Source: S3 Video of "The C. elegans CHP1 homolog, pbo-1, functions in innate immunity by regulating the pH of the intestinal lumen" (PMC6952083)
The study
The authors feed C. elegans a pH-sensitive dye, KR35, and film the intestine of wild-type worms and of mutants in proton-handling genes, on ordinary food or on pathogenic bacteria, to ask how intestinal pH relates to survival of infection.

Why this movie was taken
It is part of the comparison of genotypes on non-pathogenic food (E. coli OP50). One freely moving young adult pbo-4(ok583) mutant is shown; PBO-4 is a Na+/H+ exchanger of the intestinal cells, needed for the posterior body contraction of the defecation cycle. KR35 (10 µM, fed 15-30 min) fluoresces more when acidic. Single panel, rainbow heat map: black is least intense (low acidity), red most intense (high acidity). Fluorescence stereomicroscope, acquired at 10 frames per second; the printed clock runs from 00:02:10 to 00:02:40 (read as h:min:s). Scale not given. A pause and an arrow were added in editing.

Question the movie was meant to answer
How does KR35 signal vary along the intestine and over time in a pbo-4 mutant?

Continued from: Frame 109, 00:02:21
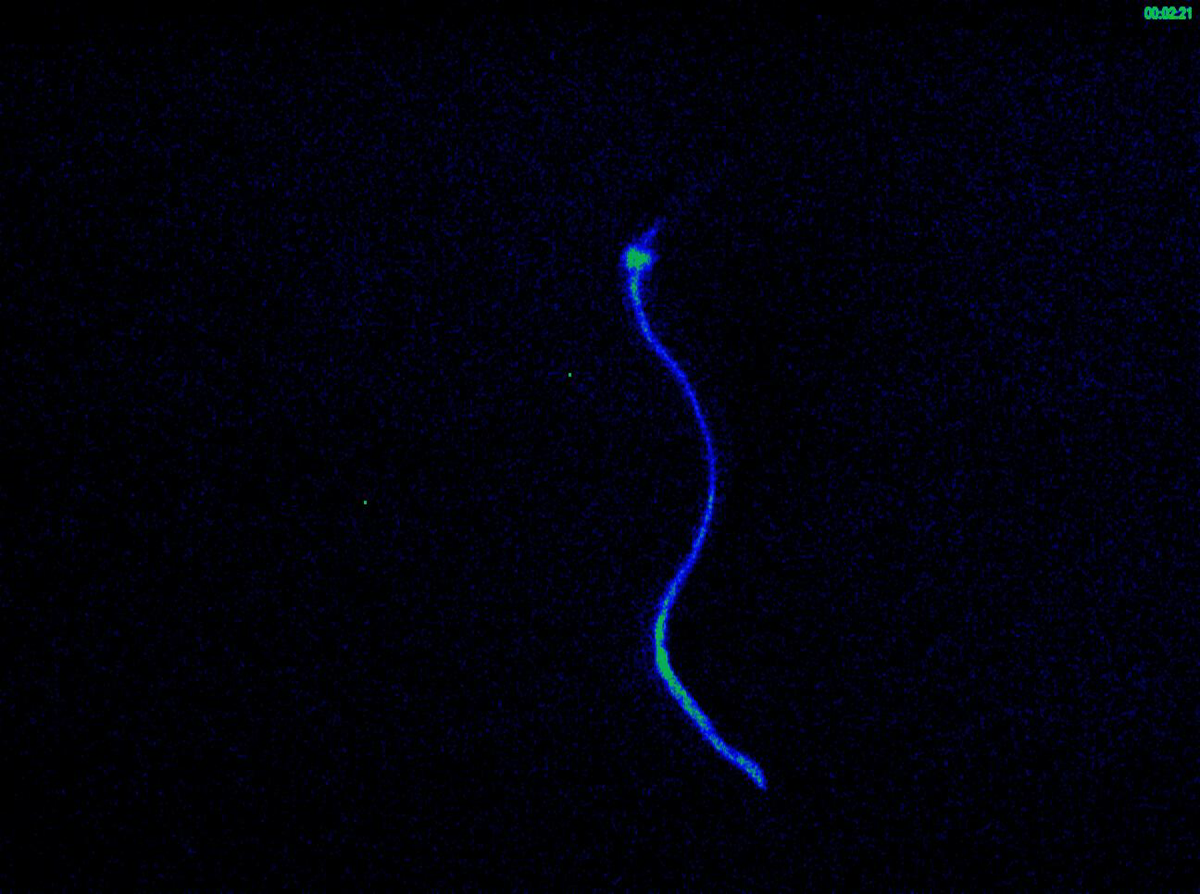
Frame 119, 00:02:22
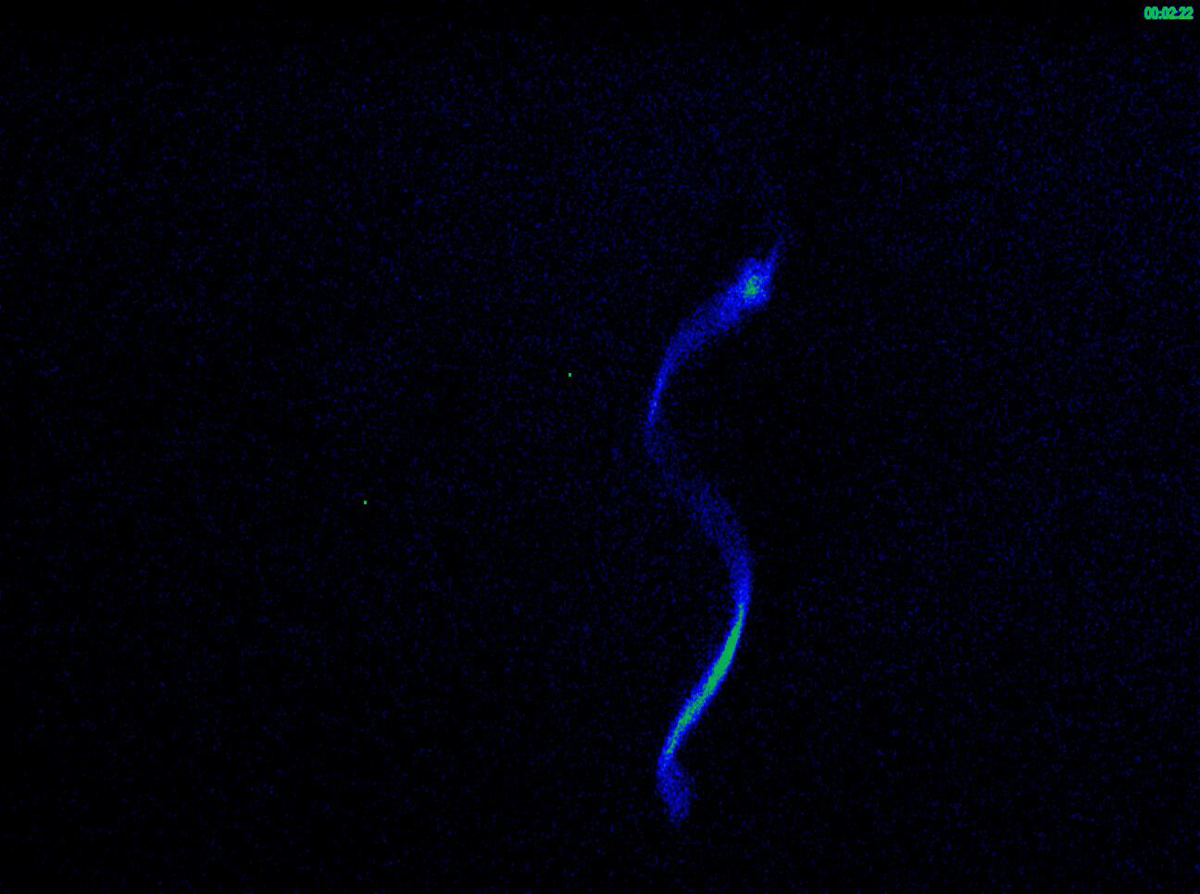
The mutant's gut keeps its two-ended acid pattern for most of this second. KR35 stays moderate in the anterior pocket and low through the midgut, while the patchy posterior stretch becomes more continuous toward its front. That stretch gains no ground: its front edge stays about the same distance from the tail as the bend slides tailward past it. The filling is therefore probably a change in focus or lumen orientation, or a small local redistribution of contents, rather than the start of an acid wave.

Both ends then dim abruptly as the body image doubles. The posterior signal returns first, where the gut is sliding along its own length and smears least, while the pocket, still blurred, recovers only partly. The broad, faint anterior gut and midgut are likewise motion smear, not lumen widening. No distinct posterior shortening accompanies this. About twelve seconds without a transition still fits the interval between defecation cycles, with pumping and leak probably balanced.

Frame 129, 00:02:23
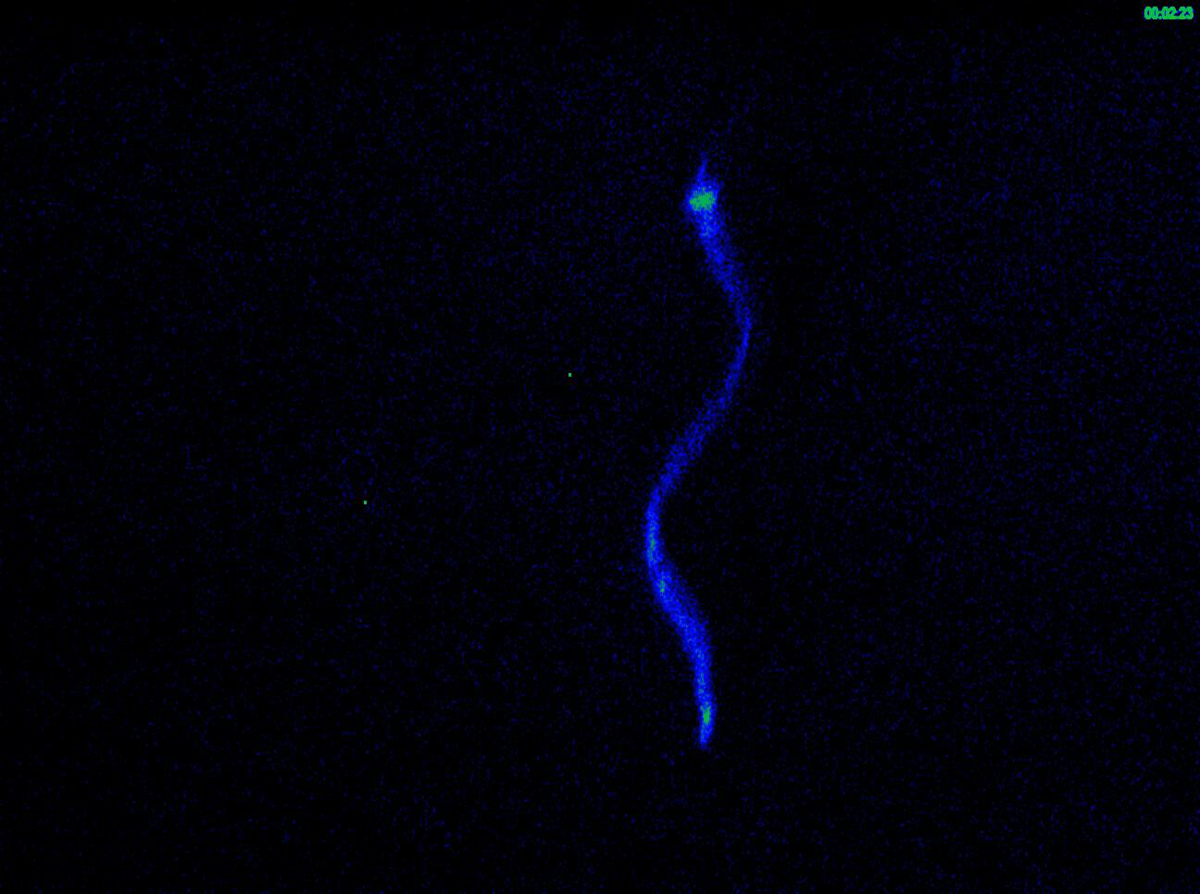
The mutant's gut keeps its two-ended acid pattern for about another second, with no proton transition. Once the body sharpens, KR35 is moderate again in the whole anterior pocket and in a short stretch of lumen behind it, confirming that the earlier partial recovery was motion smear. The midgut stays low and no front crosses it. At the end the posterior gut drops to mostly low while the pocket stays moderate, but the posterior gut is smeared across the moving body, so this is not acid passing forward.

A patchy, moderate signal persists almost to the tail tip in the sharp views. The rectal end therefore probably holds acid contents too, with less dye or a narrower lumen than the stretch ahead of it.

The bends travel tailward through the posterior stretch without shifting its front edge, and the body shows no distinct posterior shortening. About thirteen seconds without a transition still fits a resting phase between defecation cycles.

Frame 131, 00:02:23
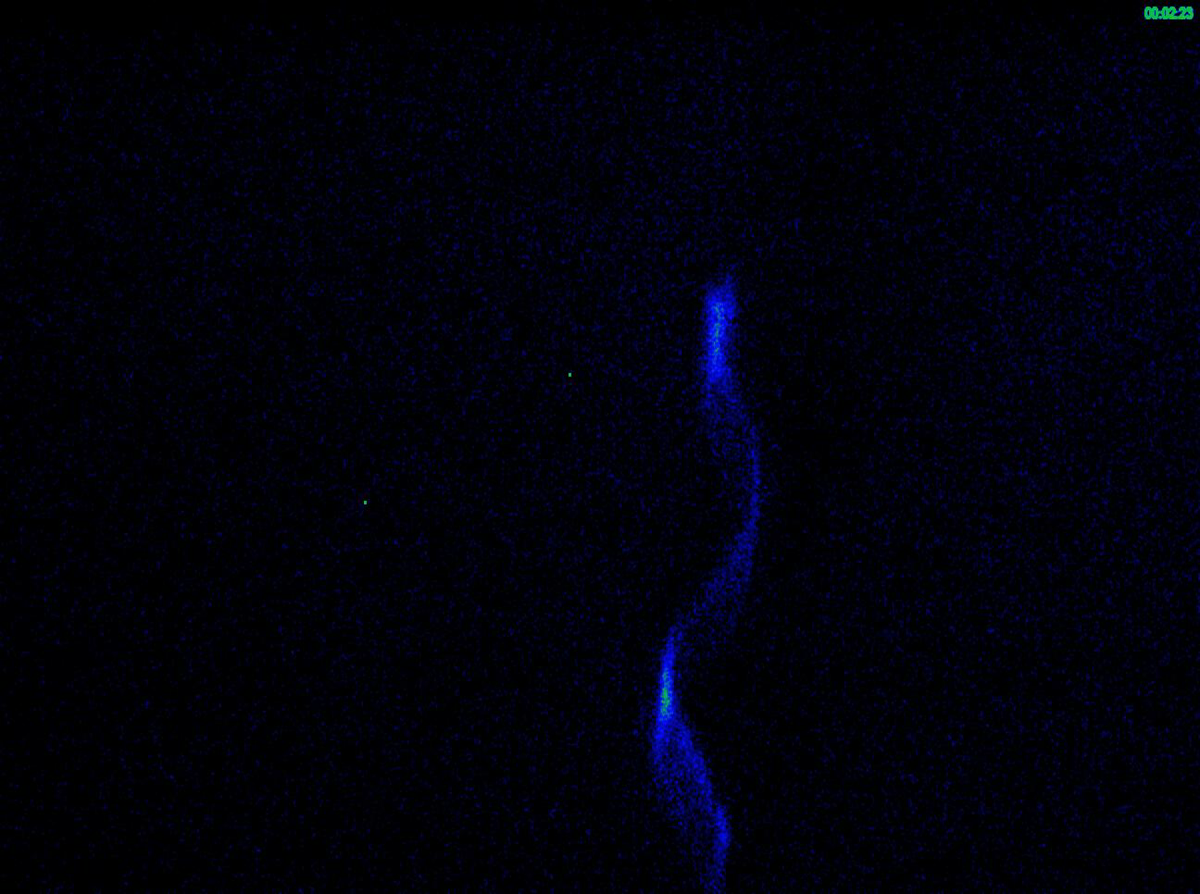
The mutant's gut probably stays in its resting acid state over these two tenths of a second, with the ends merely exchanging which one is smeared. KR35 in the front of the posterior stretch is moderate again within about a tenth of a second, so its preceding drop was motion smear, as suspected. The anterior pocket meanwhile fades to a mostly low streak drawn out along the worm's tailward shift, too fast for its contents to be neutralised. The surviving posterior peak lies where the gut runs along that shift and smears least, so it does not mark new proton pumping. The midgut stays low, and no front crosses it.

The bends lie slightly farther from the head, which still fits forward crawling on a moving stage. The tail reaches the edge of view, so a posterior contraction cannot be judged at the end.

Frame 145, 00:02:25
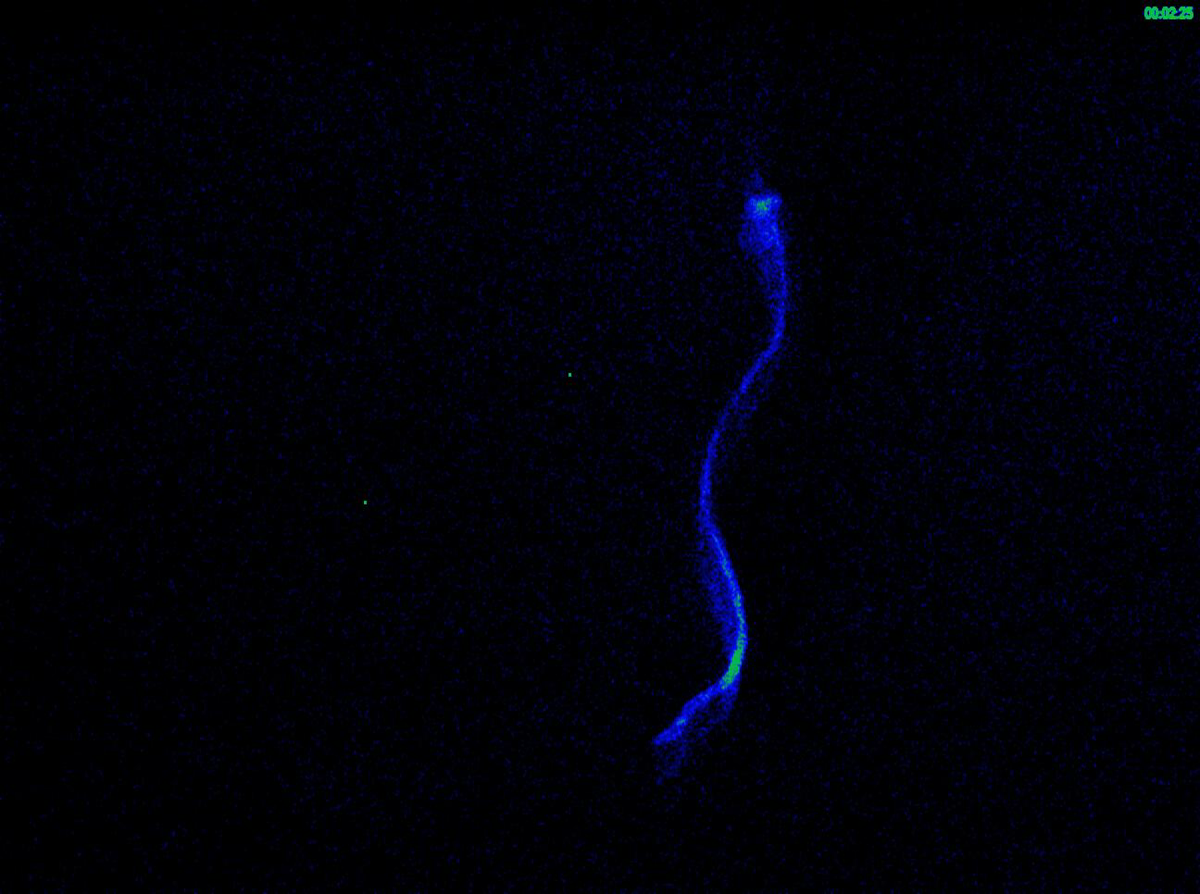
The mutant's gut still shows its two-ended acid pattern, and its posterior acid has not begun to move forward. KR35 returns to moderate in the anterior pocket and the short lumen behind it once the body sharpens, confirming that the previous streak was motion smear. The midgut stays low. The front of the posterior stretch lies a little closer to the head late in the interval, but only returns to where it stood at 00:02:22-00:02:23. It has wobbled between about 60% and 70% of the way from pocket to tail, with no net advance, as the crawling gut changes posture. The current doubled image leaves only scattered moderate signal there and a peak at the posterior bend, so it adds no evidence of an acid wave.

The bends keep passing tailward as the worm crawls forward. With the tail back in view, no distinct posterior shortening is apparent. After about fifteen seconds, the gut is probably still between defecation cycles.

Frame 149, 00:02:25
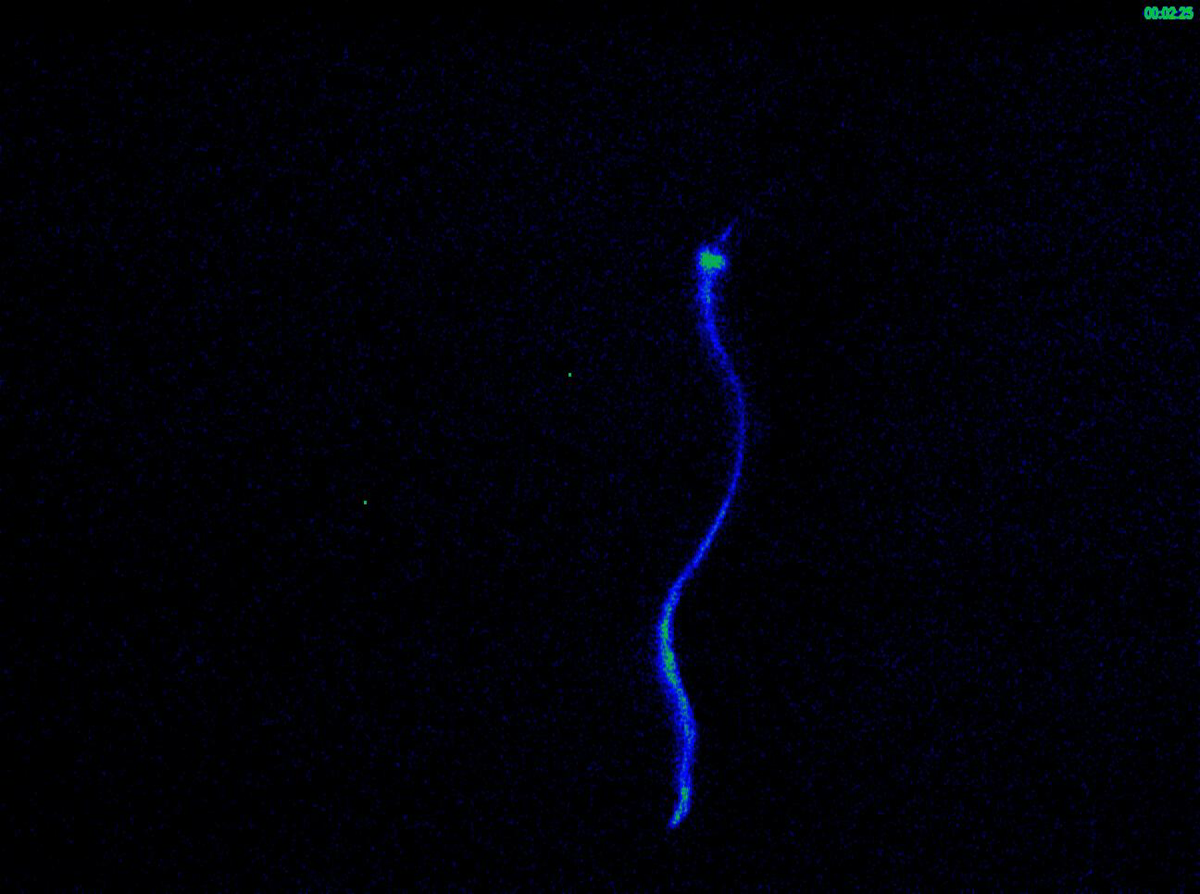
The mutant's gut keeps its two-ended acid pattern through this fraction of a second, with the posterior acid front in its usual place. In the sharp views KR35 is moderate in the anterior pocket and, with some flicker, in the short lumen behind it, low through the midgut and moderate again from roughly three fifths of the way to the tail. That front edge holds its distance from the pocket, so there is still no advancing acid wave. The mid-interval dimming comes and goes with motion smear.

The posterior stretch is patchier at the end, with a separate moderate patch near the tail tip. This supports some acid contents at the rectal end, but the remaining smear prevents reading the gaps as proton loss.

The bends pass tailward past the same gut regions while head-to-tail span is maintained, so body-wall muscle drives crawling without a distinct posterior contraction. The gut is probably still between cycles.

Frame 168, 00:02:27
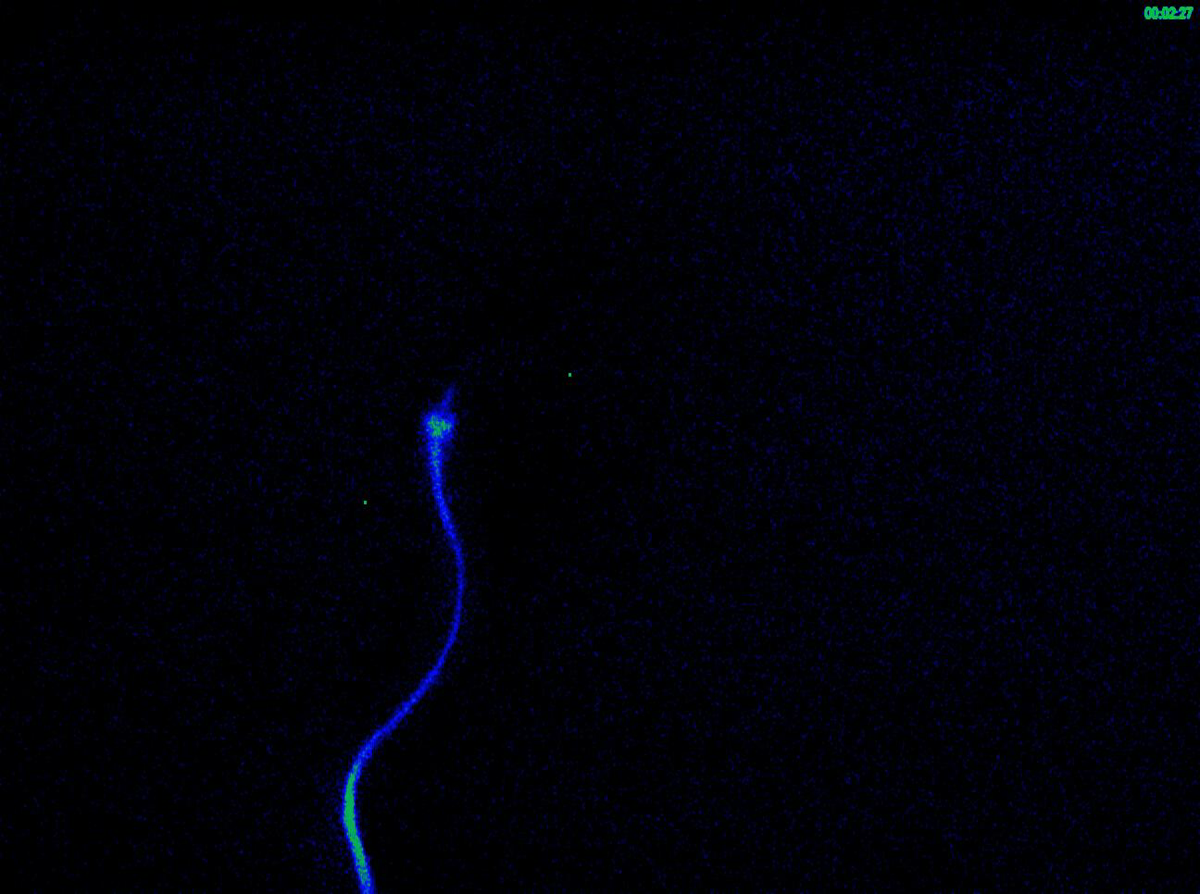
The mutant's gut keeps its two-ended acid pattern, and its posterior acid stretch now reads as nearly continuous without advancing. KR35 becomes moderate along most of that stretch once the body sharpens, but its front stays about the same distance behind the pocket while bends pass over it. The earlier gaps were therefore probably smear or focus rather than proton loss, although slight local mixing is possible. The midgut stays low, so there is no acid wave.

Both ends fade mid-interval as the body image doubles, then return within a few tenths of a second. The pocket ends patchier, too small a change to call neutralisation.

The head swings one way, then the other, and each bend passes tailward. While the tail is visible, length along the gut holds despite deeper bending, so there is no distinct posterior contraction; afterwards the tail is out of view. About seventeen seconds without a transition still fits the interval between cycles.

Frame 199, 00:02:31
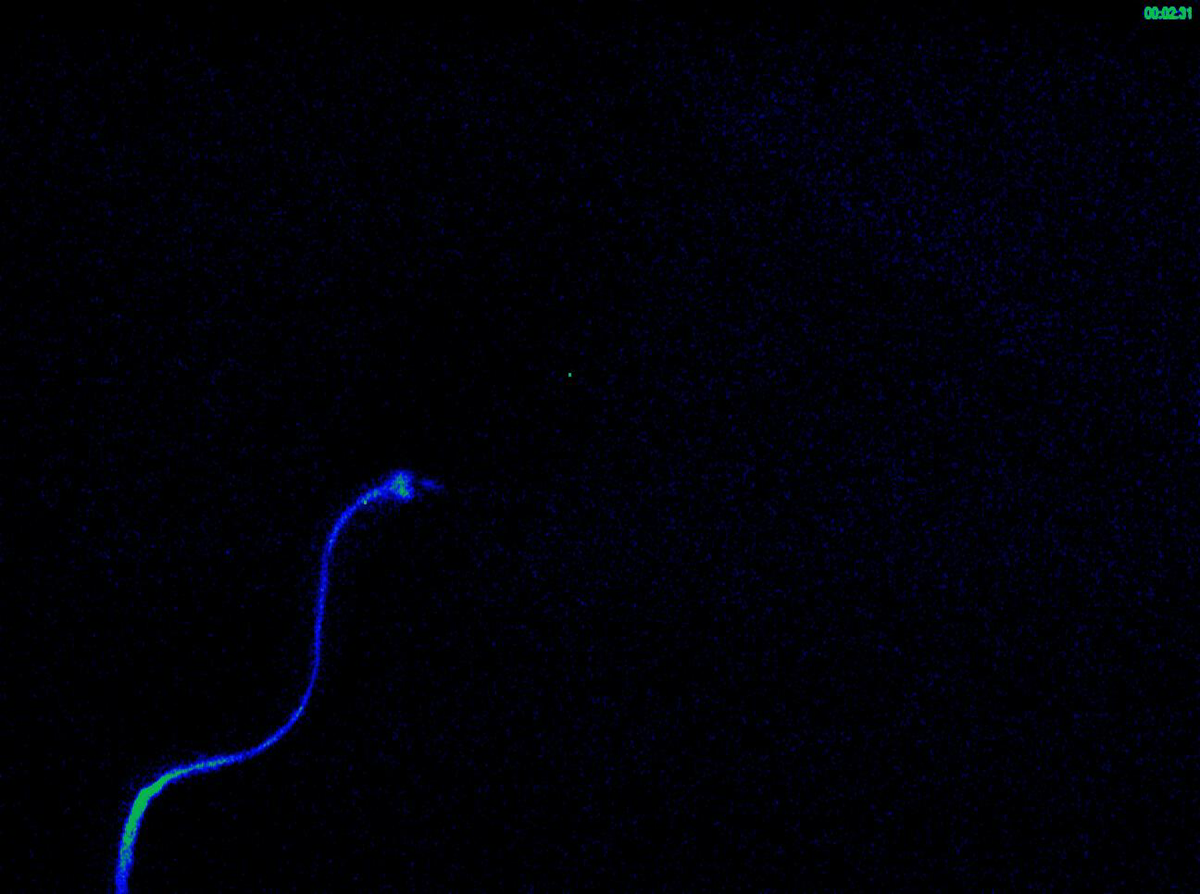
The mutant's gut keeps its two-ended acid pattern for another three to four seconds, but its anterior end weakens while its posterior end does not. From about 00:02:28 KR35 in the anterior pocket is patchy and roughly a quarter below its earlier level, recovering only partly in later sharp views. The midgut stays low and the posterior stretch steady and moderate, so bleaching or defocus of the whole gut is an unlikely cause. Some anterior protons may be buffered or leak away, or fresh food from the pharynx may dilute the dye; a local change of focus as the head tilts remains possible.

The posterior front stays a little over three fifths of the way from pocket to tail while whole bends pass over it, so the stretch is not a slowly advancing acid wave. The brief dimming mid-interval is motion smear.

The last part of the gut is weaker and only speckled with moderate signal when the tail is in view, again suggesting less acid, less dye or a narrower lumen near the rectum. Length from pocket to tail is nearly the same at two such moments about a second and a half apart, so no posterior contraction is evident then.

About 21 seconds without a transition still fit an interval between cycles, so a missed contraction is not yet shown.

